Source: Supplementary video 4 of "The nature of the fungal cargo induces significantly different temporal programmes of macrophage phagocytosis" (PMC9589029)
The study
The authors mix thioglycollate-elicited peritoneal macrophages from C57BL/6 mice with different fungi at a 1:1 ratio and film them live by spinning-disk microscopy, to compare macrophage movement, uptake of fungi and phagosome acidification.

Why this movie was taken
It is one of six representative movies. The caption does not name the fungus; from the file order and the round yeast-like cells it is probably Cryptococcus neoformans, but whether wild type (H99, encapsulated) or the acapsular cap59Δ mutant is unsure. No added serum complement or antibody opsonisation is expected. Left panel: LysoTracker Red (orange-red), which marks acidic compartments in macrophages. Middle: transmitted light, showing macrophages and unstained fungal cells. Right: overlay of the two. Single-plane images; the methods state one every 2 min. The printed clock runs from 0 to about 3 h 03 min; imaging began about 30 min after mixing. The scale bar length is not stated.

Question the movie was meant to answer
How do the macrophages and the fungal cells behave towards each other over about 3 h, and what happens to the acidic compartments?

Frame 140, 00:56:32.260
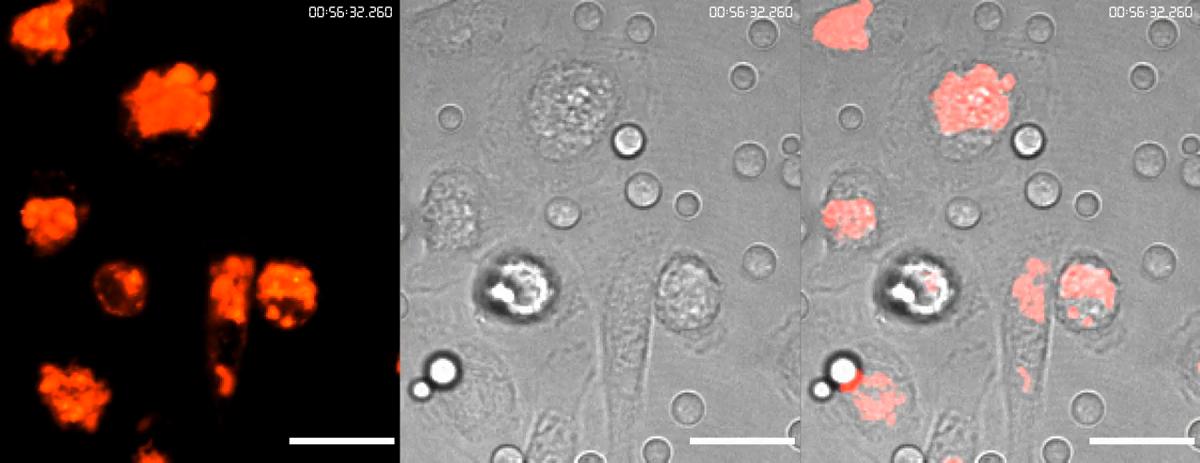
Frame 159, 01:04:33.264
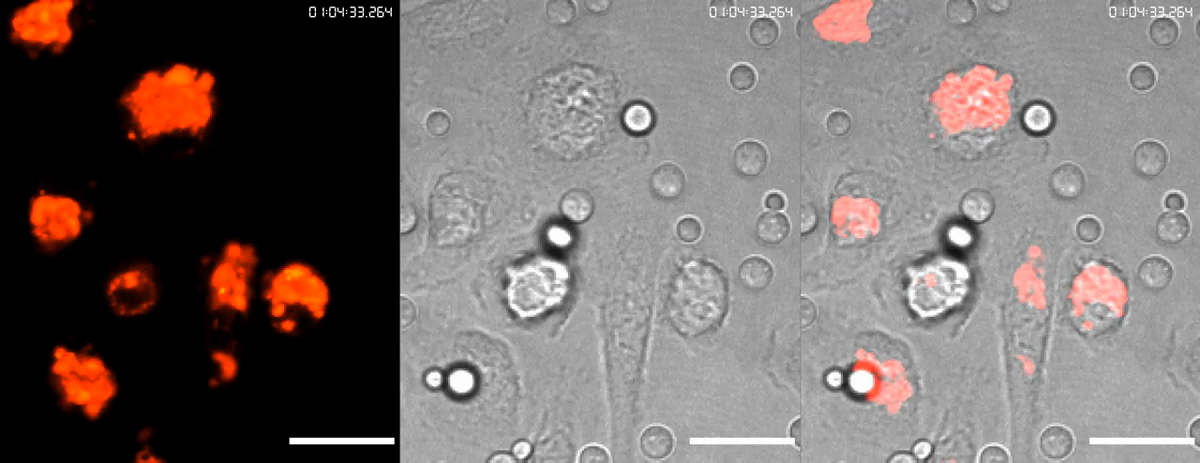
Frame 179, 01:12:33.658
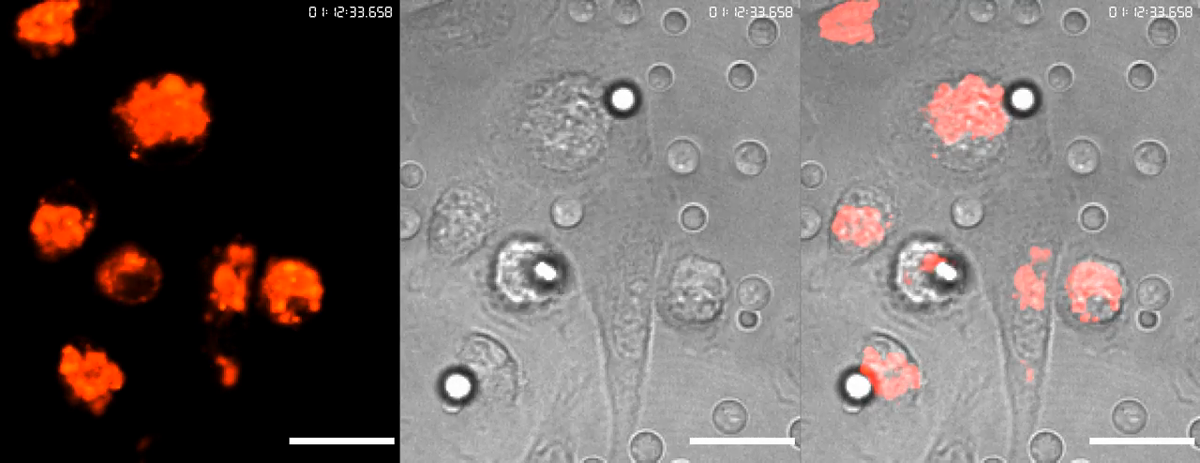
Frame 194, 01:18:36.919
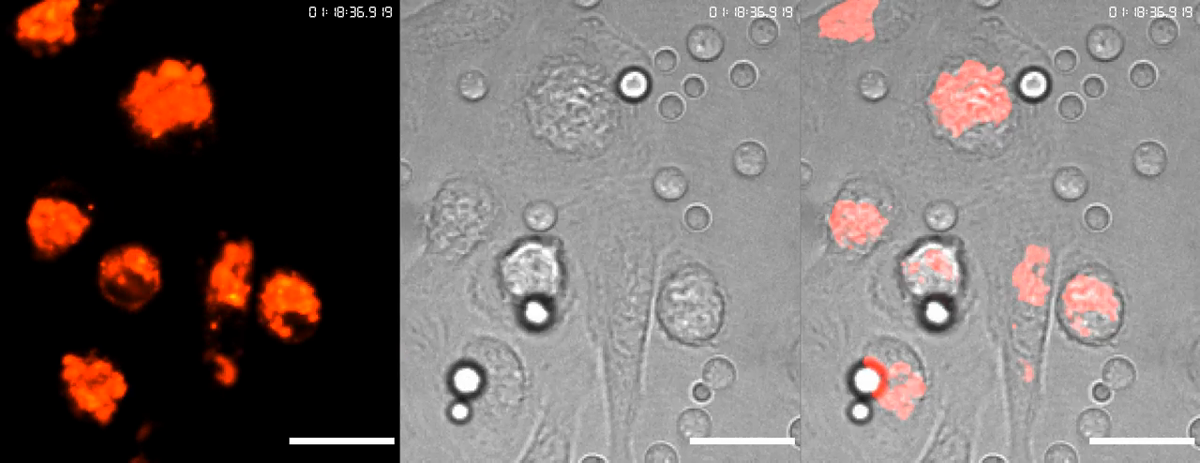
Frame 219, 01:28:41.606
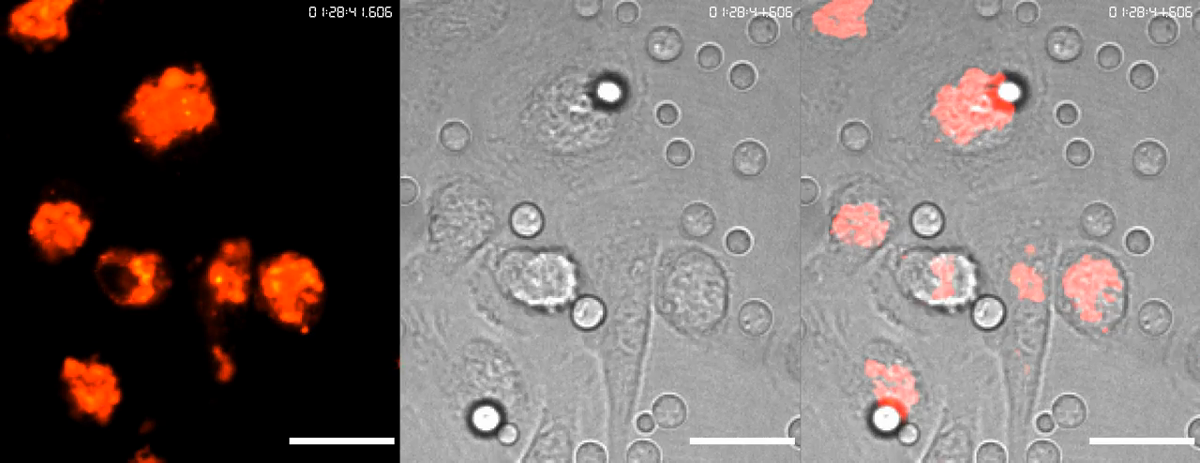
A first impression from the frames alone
Tethered yeast travel around the macrophage body in long, mostly one-way arcs, in opposite senses on two cells. The notes describe each move separately; in order they form arcs. The upper macrophage's yeast goes from its lower right flank (about 56 min) up the right side (62-92 min), to the top (98-100 min), the upper left (104 min) and the left flank (108-120 min), roughly half a turn counter-clockwise with in-and-out excursions. The central macrophage's yeast goes from left (about 50-52 min) to top (62-66 min), right (about 70-72 min) and bottom (78 min), mostly clockwise, then settles at lower right. Both stay near the cell-body margin. Free drift should carry a yeast away, and a fixed bond should hold it still, so this suggests rolling or sliding on a mobile tether, or transport by cortical flow or travelling ruffles. Opposite senses argue against one global flow. A chance walk confined to the rim, or a swap of yeast between time points, remains possible.

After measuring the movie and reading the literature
Yeast on macrophages seem to wander, not orbit
In one movie, three of three tracked yeast lingering at macrophages moved in steps about as large and as undirected as free yeast nearby, and none of the three turned around its cell significantly more one-way than chance, although the test could have missed a slow bias.

Limits first. The tests that would settle the mechanism (seconds-resolution 3D imaging, actin reporter, inhibitors, inert beads) cannot be run on this movie. The test that can be run, angular persistence against chance, went against one-way travel in 3 of 3 tracked yeast but is weak: with the real step noise it detects a 7 deg/step drift in 64%, 25% and 73% of trials (upper, central, lower-left).

The 455 frames hold 92 distinct images about 2 min apart. I followed the bright-cored yeast at the upper and central macrophages, and a third at the lower-left macrophage that nobody had picked for an arc.

At the upper cell the positions are as described. The yeast ends 219 deg counter-clockwise from its start, by 22 forward and 11 backward steps and a retreat at 84 min. Sign-flipping gives p=0.08, 0.05-0.22 across centres, and 0.19 allowing for window choice; one simulation gives 0.04. This is the best case for a bias, and it is borderline.

At the central cell the order of positions holds but the "arc" does not: between left and top the yeast lies over the body (frame 145), and a 12 px change of centre turns +159 deg into -242. The argument from opposite senses falls. A short-range angular correlation there (+0.27, p=0.05, one centre only) counts mildly against me. The third yeast shows no net rotation.

Step size is the strongest evidence. The three yeast have 2-min MSDs of 389, 632 and 190 px2; free yeast in the same images mostly 160-500, up to about 830; stuck yeast 2-11, which excludes stage drift. MSD exponents are 0.85-0.91. Flow-coupled beads on fibroblasts instead reach a slope of about 2 (PMC5299216).

Tethering itself is inferred. A free walk would stay as close with probability 0.02-0.07 (up to 0.16 with a looser limit), chosen post hoc, and dark rings show height, not binding.

In the other movies fungi also sit high on macrophages, but I saw no orbiting by eye in the three sampled along time; two were barely sampled, and none was tracked.

The paper plots macrophage tracks and uptake: none for wild-type C. neoformans, little for cap59 (Figs 1, 3, 4, 6; text). I found nothing on yeast moving over macrophages, and searches gave no direct precedent. For these three yeast, hindered Brownian wandering explains the record; a slow bias on one cell remains possible.

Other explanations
1) Slow or intermittent transport by cortical flow, ruffles or rolling added to wandering (about 14%). For: net 219 deg on 1 of 3 cells; power to see about 7 deg/step is limited. Against: flow-coupled beads move persistently with MSD slope about 2 (PMC5299216; fibroblasts, seconds, so an imperfect comparison), unlike these steps; net angle near zero on the third cell.
2) Swap of yeast between time points (about 8% for each main track). For: steps up to 56 px (84 min) exceed a yeast diameter; weak ring at 56-64 min; central yeast uncertain after about 86 min. Against: normally one dark-ringed candidate was near each cell; the central yeast links back to one on the left macrophage at about 42-46 min (inferred).
3) Stage drift, focus change or bulk flow (about 3%). Against: stuck yeast move 2-11 px2 with little growth over lags. Convection of mobile yeast is not excluded.

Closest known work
PMC5299216 (opened, passages) is the nearest: beads on fibroblast lamellipodia ride actin flow with directed MSD; it recalls beads that are Brownian until engaged. Same question of surface-particle motion; different cell, firmly bound 1 um beads, 33 ms sampling. What is left as new: only that unengulfed yeast near macrophages look like the unengaged state in one movie, which is ordinary.
PMC9589029 (source, opened): same movies; reports near-absent uptake of C. neoformans, not yeast surface motion.
PMC2518865 (abstract opening only): HPV particles on HeLa show confined, random and directed modes; far smaller particles.
PMC12849310 (abstract opening only): cortical flow in detached Dictyostelium leaves surface particles unmoved.
PMC10425417, PMC5875765 (abstract openings only): Cryptococcus-macrophage uptake; no surface tracking in the part seen.
PMC1976318, PMC1988836 (abstract openings only): cell-to-cell transfer of internalised Cryptococcus.

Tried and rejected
LysoTracker-centred versus fixed-centre angles: neither significant. Moving the centre by 12 px reversed the central cell's sense, so "opposite senses" was rejected. Range test for arc selection: p=0.19, 0.68, 0.60. Confined-walk simulation: lowest p, 0.04 for the upper cell, reported but not relied on because it assumes a uniform annulus and the arc was chosen post hoc. My first power figure (86-100%) was too generous and is replaced by a check. Free-yeast tracks contain linking errors at long lags, so only short lags are used. The scale bar is unlabelled, so no micrometre diffusion coefficient is claimed.

